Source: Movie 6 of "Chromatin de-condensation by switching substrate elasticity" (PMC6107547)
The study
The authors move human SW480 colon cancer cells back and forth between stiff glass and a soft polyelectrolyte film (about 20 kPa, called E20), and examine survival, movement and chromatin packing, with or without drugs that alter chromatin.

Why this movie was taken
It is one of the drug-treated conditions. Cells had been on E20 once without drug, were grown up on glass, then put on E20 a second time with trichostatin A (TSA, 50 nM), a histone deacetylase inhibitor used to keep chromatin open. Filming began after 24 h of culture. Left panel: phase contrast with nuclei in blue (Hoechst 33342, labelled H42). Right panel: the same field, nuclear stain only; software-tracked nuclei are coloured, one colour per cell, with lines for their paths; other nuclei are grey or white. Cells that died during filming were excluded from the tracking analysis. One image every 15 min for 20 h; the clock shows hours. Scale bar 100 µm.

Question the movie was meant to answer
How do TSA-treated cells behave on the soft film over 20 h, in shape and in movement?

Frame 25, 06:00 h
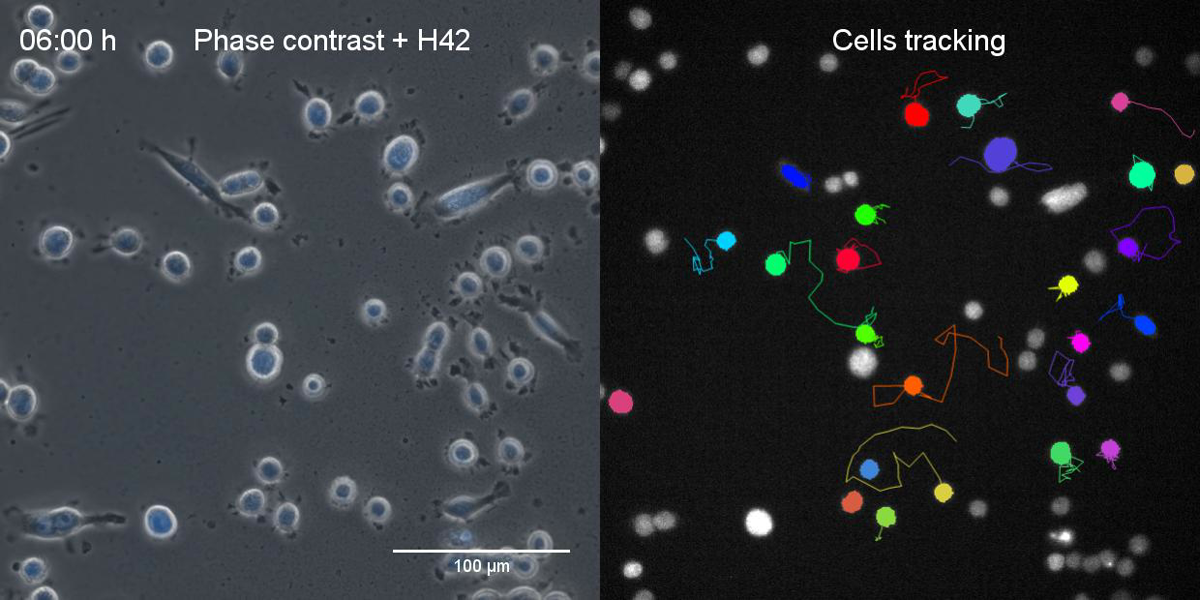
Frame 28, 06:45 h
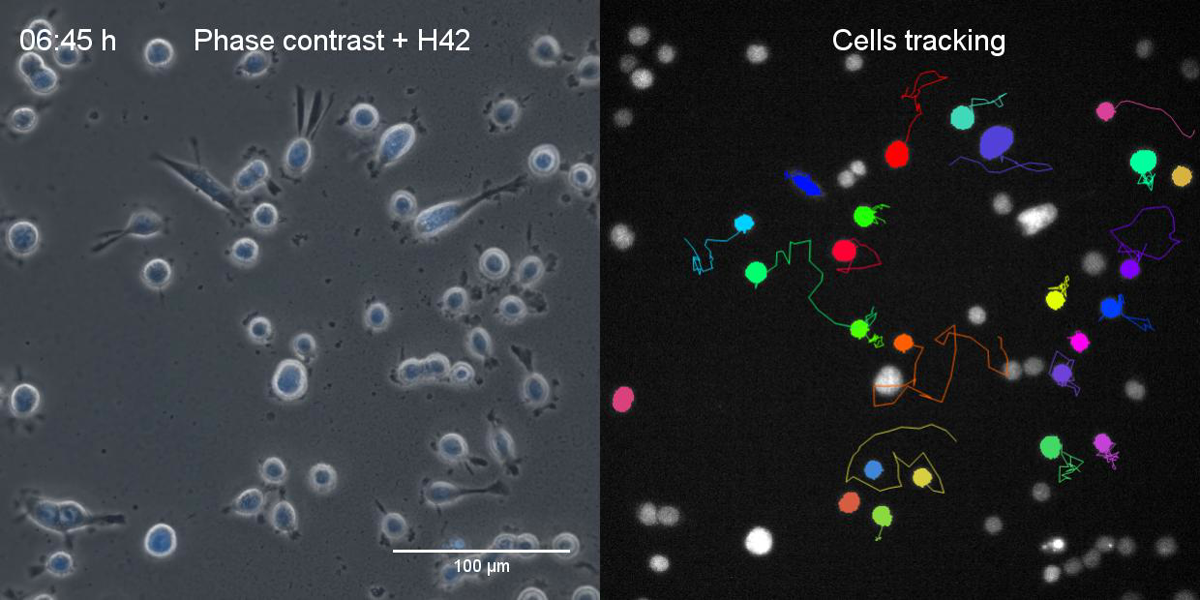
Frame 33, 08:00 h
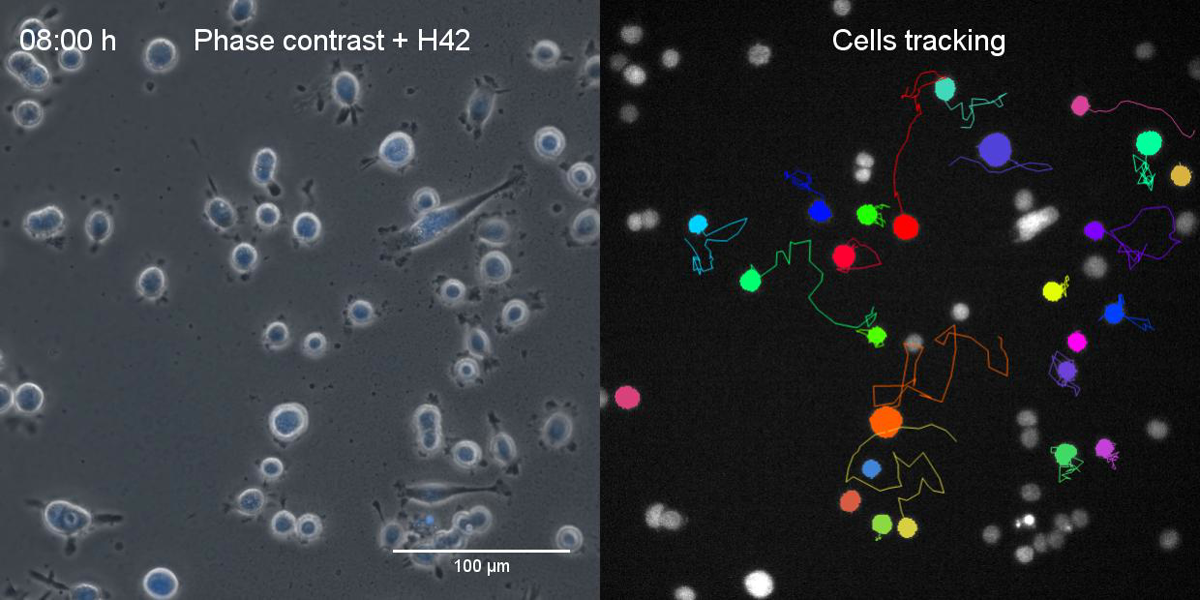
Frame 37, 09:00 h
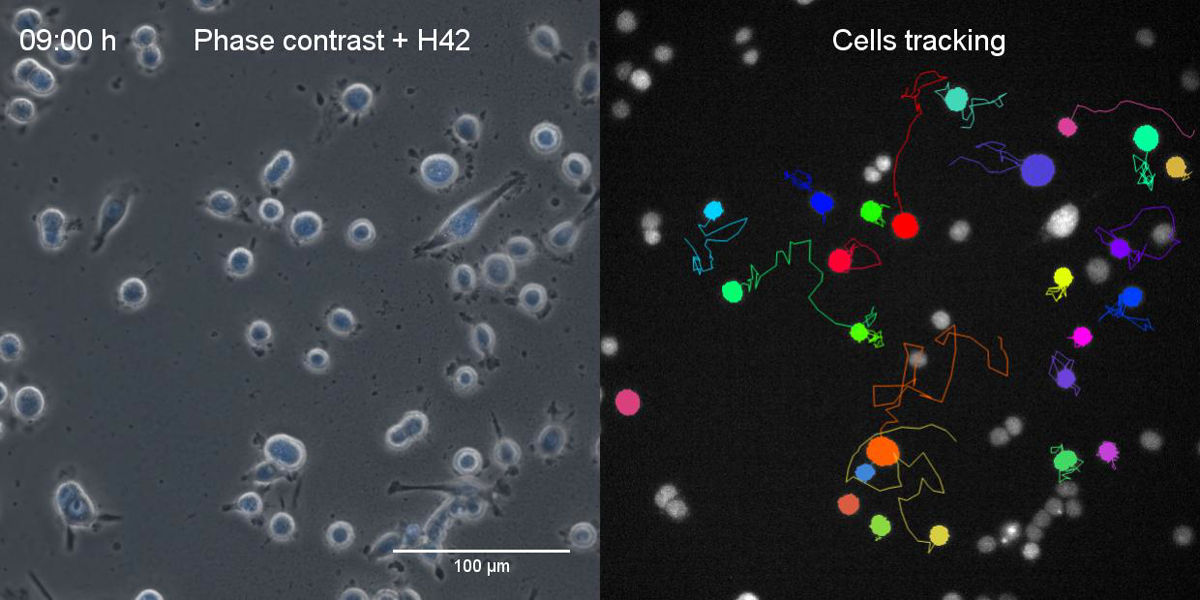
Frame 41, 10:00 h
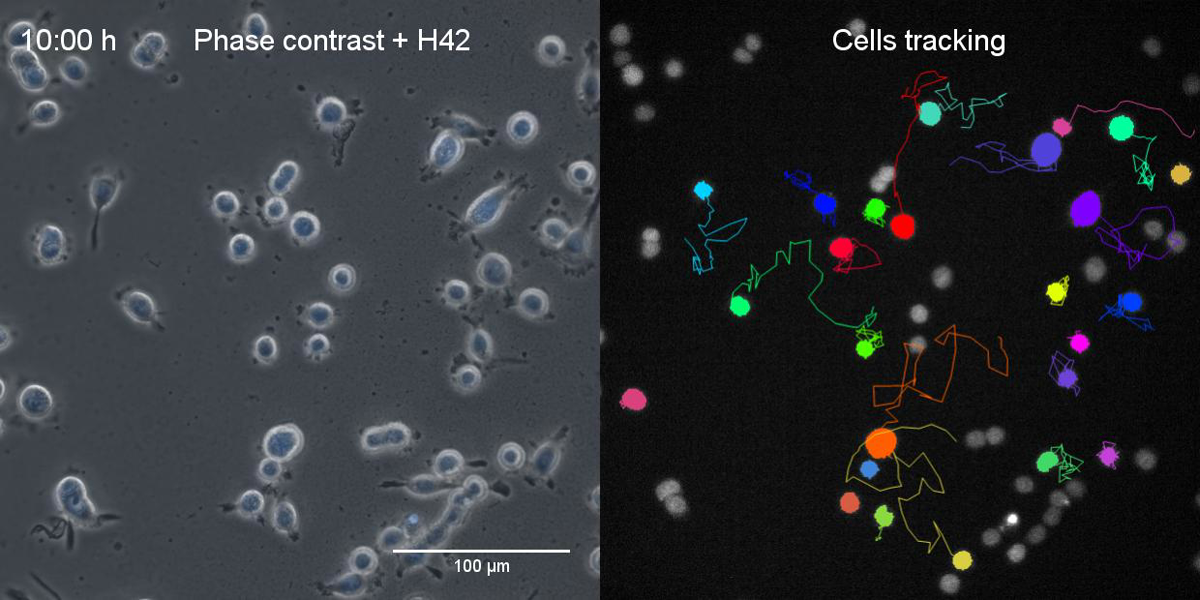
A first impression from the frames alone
Notched leading nuclear pole later shows a faint Hoechst haze beyond it: possible herniation or rupture. The frames show the nucleus becoming elongated and notched (about 06:15-07:15 h). At about 08:00-09:00 h, near maximum stretch, weak Hoechst signal extends past the sharp nuclear edge at the same end. After recoil the outline is smooth. In other work, HDAC inhibition decompacts chromatin, softens nuclei and promotes nuclear blebs. My inference is that stretching on the film may push chromatin or nuclear content through a weakened pole, which the notes do not consider. Out-of-focus light from a sloping nucleus, or dye in the cytoplasm, would look similar.

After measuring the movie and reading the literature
Faint dye haze beyond a notched, stretched nucleus
A notched nucleus in a stretching cell does have faint DNA-dye glow beyond one end, but the glow is about a tenth as bright as the nucleus, does not follow how stretched it is, and also appears in a stretched cell without the drug, so it is more likely dye in the cell body than spilled DNA.

The decisive tests, a nuclear-import reporter, lamin or cGAS, and a focus stack, cannot be run on this movie. What can be tested goes against herniation, on one cell.

A large cell at the right of the TSA movie stretches into a spindle, pulls its nucleus lower-left and recoils. The observation holds in 1 of 1 cell. A notch is plain at the leading pole around frames 24-33. Haze 3-5 µm beyond that pole climbs from 5-12 grey levels before frame 25 to 19-33 in frames 29-38; the rear pole stays at 3-12.5. The haze is about a tenth as bright as the nucleus. The smooth outline from frame 39 is a painted tracking mask, although unpainted frames 37-38 do lack the notch.

If stretch forced chromatin out, haze should follow elongation. It does not (rho -0.03): it peaks at frame 37, when the nucleus has already shortened. Published blebs hold about half the nuclear DNA density, and no bleb edge is visible here.

Most telling, a spindle cell on the soft film without TSA (Movie 4, 1 cell) shows equally bright haze at both nuclear poles, and a fluorescent spot where phase shows granules. A TSA-treated spindle in Movie 5 and the violet cell in this movie also have haze with tails 8 µm or more from the nucleus. The notch-then-haze sequence itself appeared in 0 of 5 other movies.

Dye or autofluorescence in cytoplasm, seen where the cell is drawn out, is therefore my preferred reading at about 70%. The haze is seen; its source, and organelles as the cause of the notch, are inferred.

Several results go against this reading. In the target, haze and phase brightness do not match pixel by pixel. Its haze is one-sided. The blue spindle cell lacks a tail. Few unpainted nuclei in this movie show haze. Violet-cell haze first rises as its nucleus lengthens. The Movie 4 nucleus later loses focus, so blur may add to its halo. Signal over the target nucleus falls about 13% from frames 34 to 38, after the haze had appeared. A tilted nuclear lobe remains the main rival (17%).

The paper's retrieved text, Figs 3-7 and Supplementary Fig S4 do not report haze, notches or rupture; its micrographs show indented nuclei without TSA. HDAC-inhibitor blebbing is known. A thin chromatin bulge stays possible at about 6%. Nothing new is established.

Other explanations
1. Out-of-focus or sloping thin nuclear lobe beside the notch, about 17%. For: haze is brightest next to the pole, fills the notch, one-sided; Movie 4 shows focus changes can blur a spindle nucleus. Against: tail of 8-14 µm; the opposite pole stays low, so global defocus is excluded but local slope is not; no z-stack. 2. Bleb or herniation without rupture, about 8%. For: polar, next to a deformed edge, TSA present, fades later. Against: about 10% of nuclear signal where published blebs have about half (PMC11883270); no bleb edge; no coupling to length; similar haze without TSA in 1 cell. 3. Rupture with chromatin leak, about 3%. For: signal within the 8 px margin mask falls from about 150k (f34) to 131k (f38), about 13%, and nuclear peak from 254 to 232; this could also be rounding, focus or saturation. Against: haze rose earlier (f29-31) while the sum was flat at 142-143k. Needs NLS-GFP/lamin/cGAS, absent here. 4. Display, compression or overlap artefact, about 2%: haze lasts about 10 frames and moves with the cell; a neighbour touches only the side, at f33. The smooth outline from f39 is an overlay artefact.

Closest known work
Nearest opened: PMC11883270 (by keyword): nuclear blebs in MEF and HCT116, with and without HDAC inhibitor valproate, live Hoechst with GFP-lamin B1; bleb DNA density about half the body. Same: Hoechst-weak material at a nuclear edge under HDAC inhibition. Differs: discrete marker-checked blebs; here about 10%, no edge, no marker, a self-stretching cell on soft film. PMC11468280 (opened by keyword): live Hoechst imaging; passages found do not address cytoplasmic signal. Not opened, abstracts only: PMC11988277, PMC12669966 (blebs and rupture after chromatin weakening), PMC12583611 (rupture and chromatin leakage in confined migration), PMC3805547 (SW480 on soft polyelectrolyte films, segregation errors). Left as new: nothing established.

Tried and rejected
Left-panel blue as an unpainted record after f39: chroma is block-compressed. Haze-granule pixel correlation in the target: no consistent relation. Sector-haze scan of six movies: finds the target (0.061, f37), but hits in Movies 3, 4, 5 and 7 include overlaps, fragments, debris and dying cells, so not used as a drug comparison. Polar measurement of elongated nuclei: first attempt missed the blue cell through a wrong search window; corrected in a check. Few elongated, isolated, unpainted nuclei qualify, and painted edges are less exact, so no rates are given.

